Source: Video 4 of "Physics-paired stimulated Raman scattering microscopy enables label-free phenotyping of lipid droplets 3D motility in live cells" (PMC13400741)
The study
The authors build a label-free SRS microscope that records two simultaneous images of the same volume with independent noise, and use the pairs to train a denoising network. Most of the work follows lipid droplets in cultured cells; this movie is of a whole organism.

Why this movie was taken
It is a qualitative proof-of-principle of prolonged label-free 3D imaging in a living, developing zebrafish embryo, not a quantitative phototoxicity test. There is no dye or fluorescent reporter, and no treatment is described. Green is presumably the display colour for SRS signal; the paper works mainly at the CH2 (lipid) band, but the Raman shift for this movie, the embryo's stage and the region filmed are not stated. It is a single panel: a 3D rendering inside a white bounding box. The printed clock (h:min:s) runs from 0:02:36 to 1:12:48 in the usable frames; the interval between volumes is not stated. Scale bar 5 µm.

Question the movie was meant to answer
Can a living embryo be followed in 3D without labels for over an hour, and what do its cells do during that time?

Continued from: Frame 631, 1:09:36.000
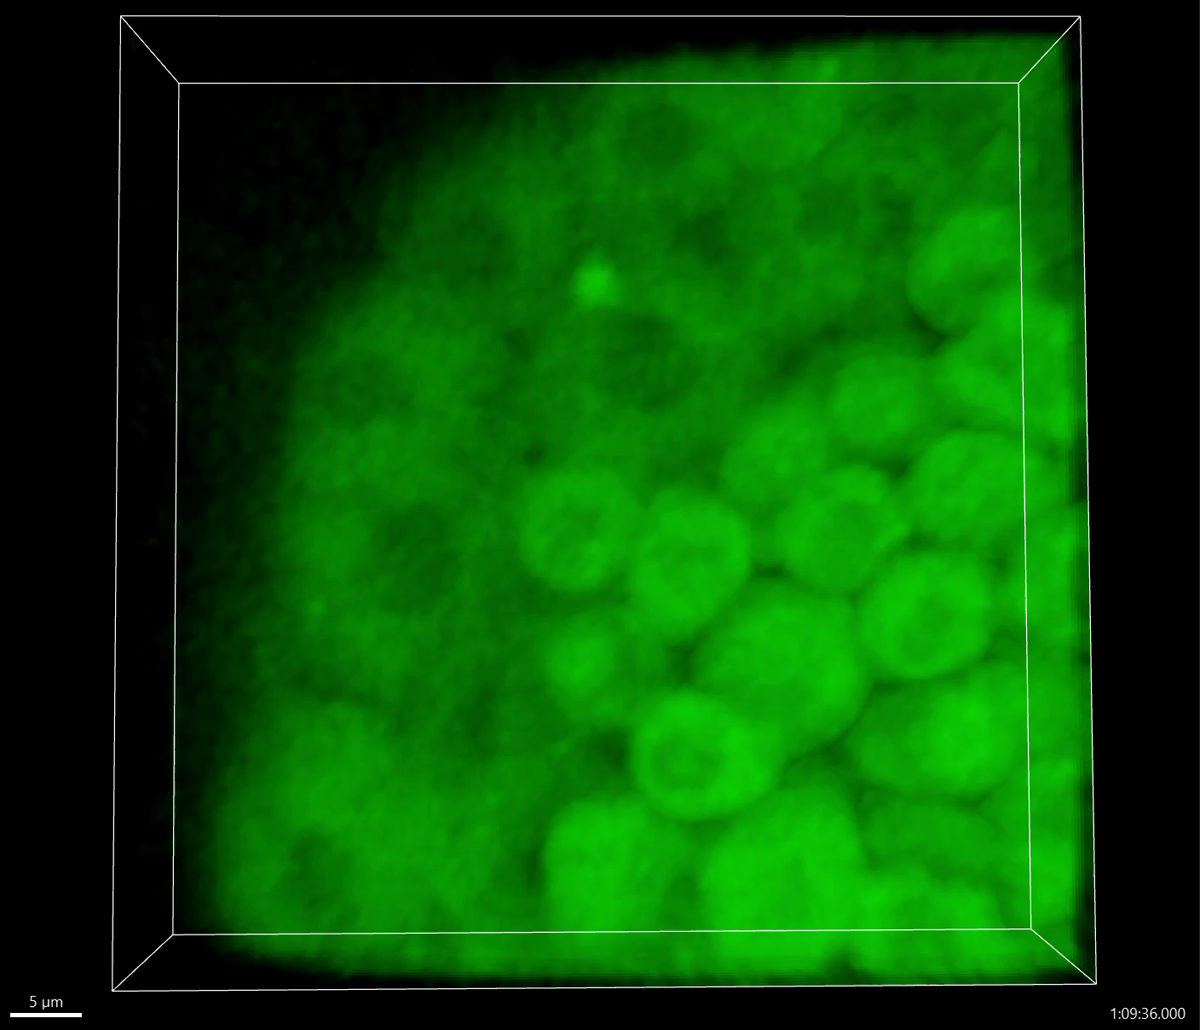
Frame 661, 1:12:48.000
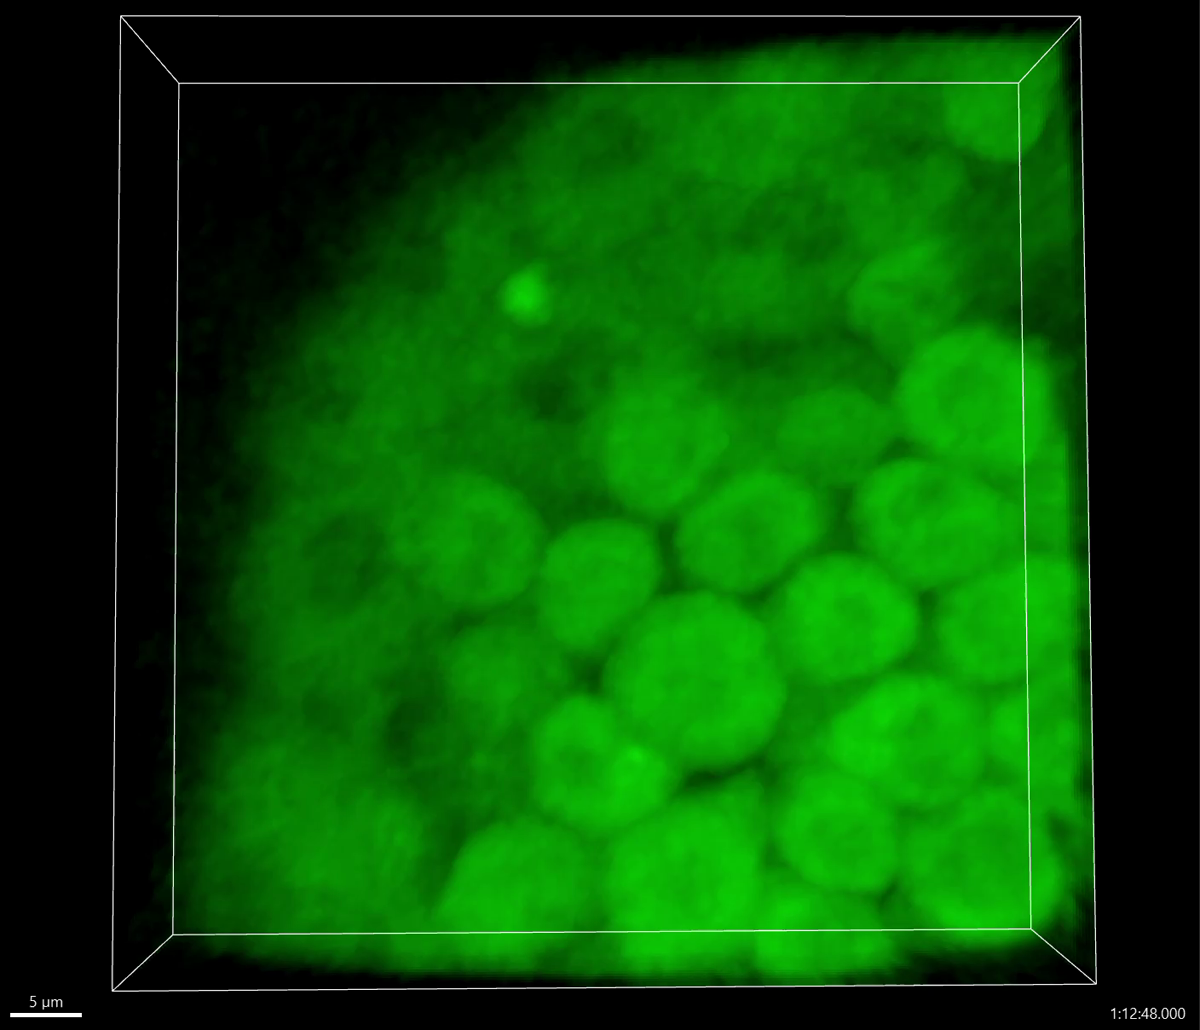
The large smooth cell is probably now in mitosis. It changes from a lopsided body pressed into its neighbours to an almost circular one about 12.5-13 µm across, still without a visible nucleus, while fluid gaps open around it. In animal cells generally, mitotic rounding comes from a stiffer actomyosin cortex, higher internal pressure and weaker adhesion. The cell shows no elongation or furrow, so it is probably before anaphase.

Its small nucleated neighbour instead tapers toward the gap beneath it, and a droplet-like granule about 1 µm wide brightens in that blunt tip, probably as lipid cargo rotates or rises into view. Nearby, two cells with a blurred border resolve into separate nucleated cells; they were already distinct, so this is emergence, not division.

Deep cells travel about 6-8 µm against 5 µm for the layer's granule, so they still slide beneath it. Continued movement and probable mitosis after 70 minutes indicate a living tissue, without ruling out subtle photodamage.

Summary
Early zebrafish deep cells probably move by changing cortical tension and adhesion in fluid-filled spaces. Here, rounded cells about 10 µm across stream past one another beside a more continuous layer with large, widely spaced nuclei, probably a covering epithelium. From 2:36 to about 12 minutes they shear, squeeze and exchange neighbours; one becomes keyhole-shaped by 12:24 and moves its body into the lobe by 14:48. A blunt, bleb-like lobe elsewhere retracts soon after 24:48.

Cells without visible nuclei round to 12-13 µm and divide at 14:00-14:36, 16:12-17:00 and 47:24-48:48. Daughters of about 9-10 µm fit the partitioning of existing cytoplasm without growth. Dim centres appear in some daughters about 3-6 minutes after separation, probably re-formed nuclei. Another cell probably enters mitosis at 25:48-27:00 but leaves the volume, and one more is probably rounding for mitosis at 1:12:48.

From about 40 minutes cells fill the fluid gap. The shared movement stops at about 52:30, then the layer and deep cells both travel back the opposite way, with the deep cells clearly faster.

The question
The movie answers this partly. It clearly shows that living embryonic cells can be followed in 3D without labels for 70 minutes: nuclei, borders and inclusions stay recognisable from 2:36 to 1:12:48. The sequences around 14:00-14:36, 16:12-17:00 and 47:24-48:48 show division, and later cells still move and deform. Individual fates are less secure, because cells sink, overlap or leave the volume, and overlapping cells that part can mimic division, as probably happens at 52:24-53:48. Embryo movement and sample drift cannot be told apart. Chromosomes and spindles are not resolved. With no unilluminated control and no known stage, the movie cannot show that development was normal or free of photodamage.

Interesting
The whole field reverses at about 52:30. The layer's landmark had moved steadily one way, then returned 11-12 µm by 1:00:36, while one deep cell moved about 22 µm. The shared turn suggests rolling or settling of the embryo, or a tissue-wide contraction; the extra deep-cell movement suggests sliding beneath an epithelium or a depth effect in a curved sample. I am confident of the reversal and the relative motion, but not their causes. A fixed reference, membrane and enveloping-layer reporters and actomyosin inhibition would test them.

Mitoses are scattered: divisions near 14, 16 and 48 minutes, and probable entries near 26 and 70 minutes. In fixed zebrafish embryos, cell-cycle synchrony falls sharply at division cycle 10 (PMC13680386), so scattered mitoses would fit a later stage, but a few events in a small volume cannot stage the embryo. My confidence is low. A histone reporter across a larger volume, with lineage tracking, would settle it.

One cell carries a roughly 3 µm inclusion plus granules, clear at 2:36 and 12:24, that most neighbours lack. It could be inherited yolk, stored lipid or engulfed debris. I am confident that it travels with its host, but not of its identity. Multiband SRS for lipid and protein, with lipid, lysosome and apoptosis markers, would identify it.

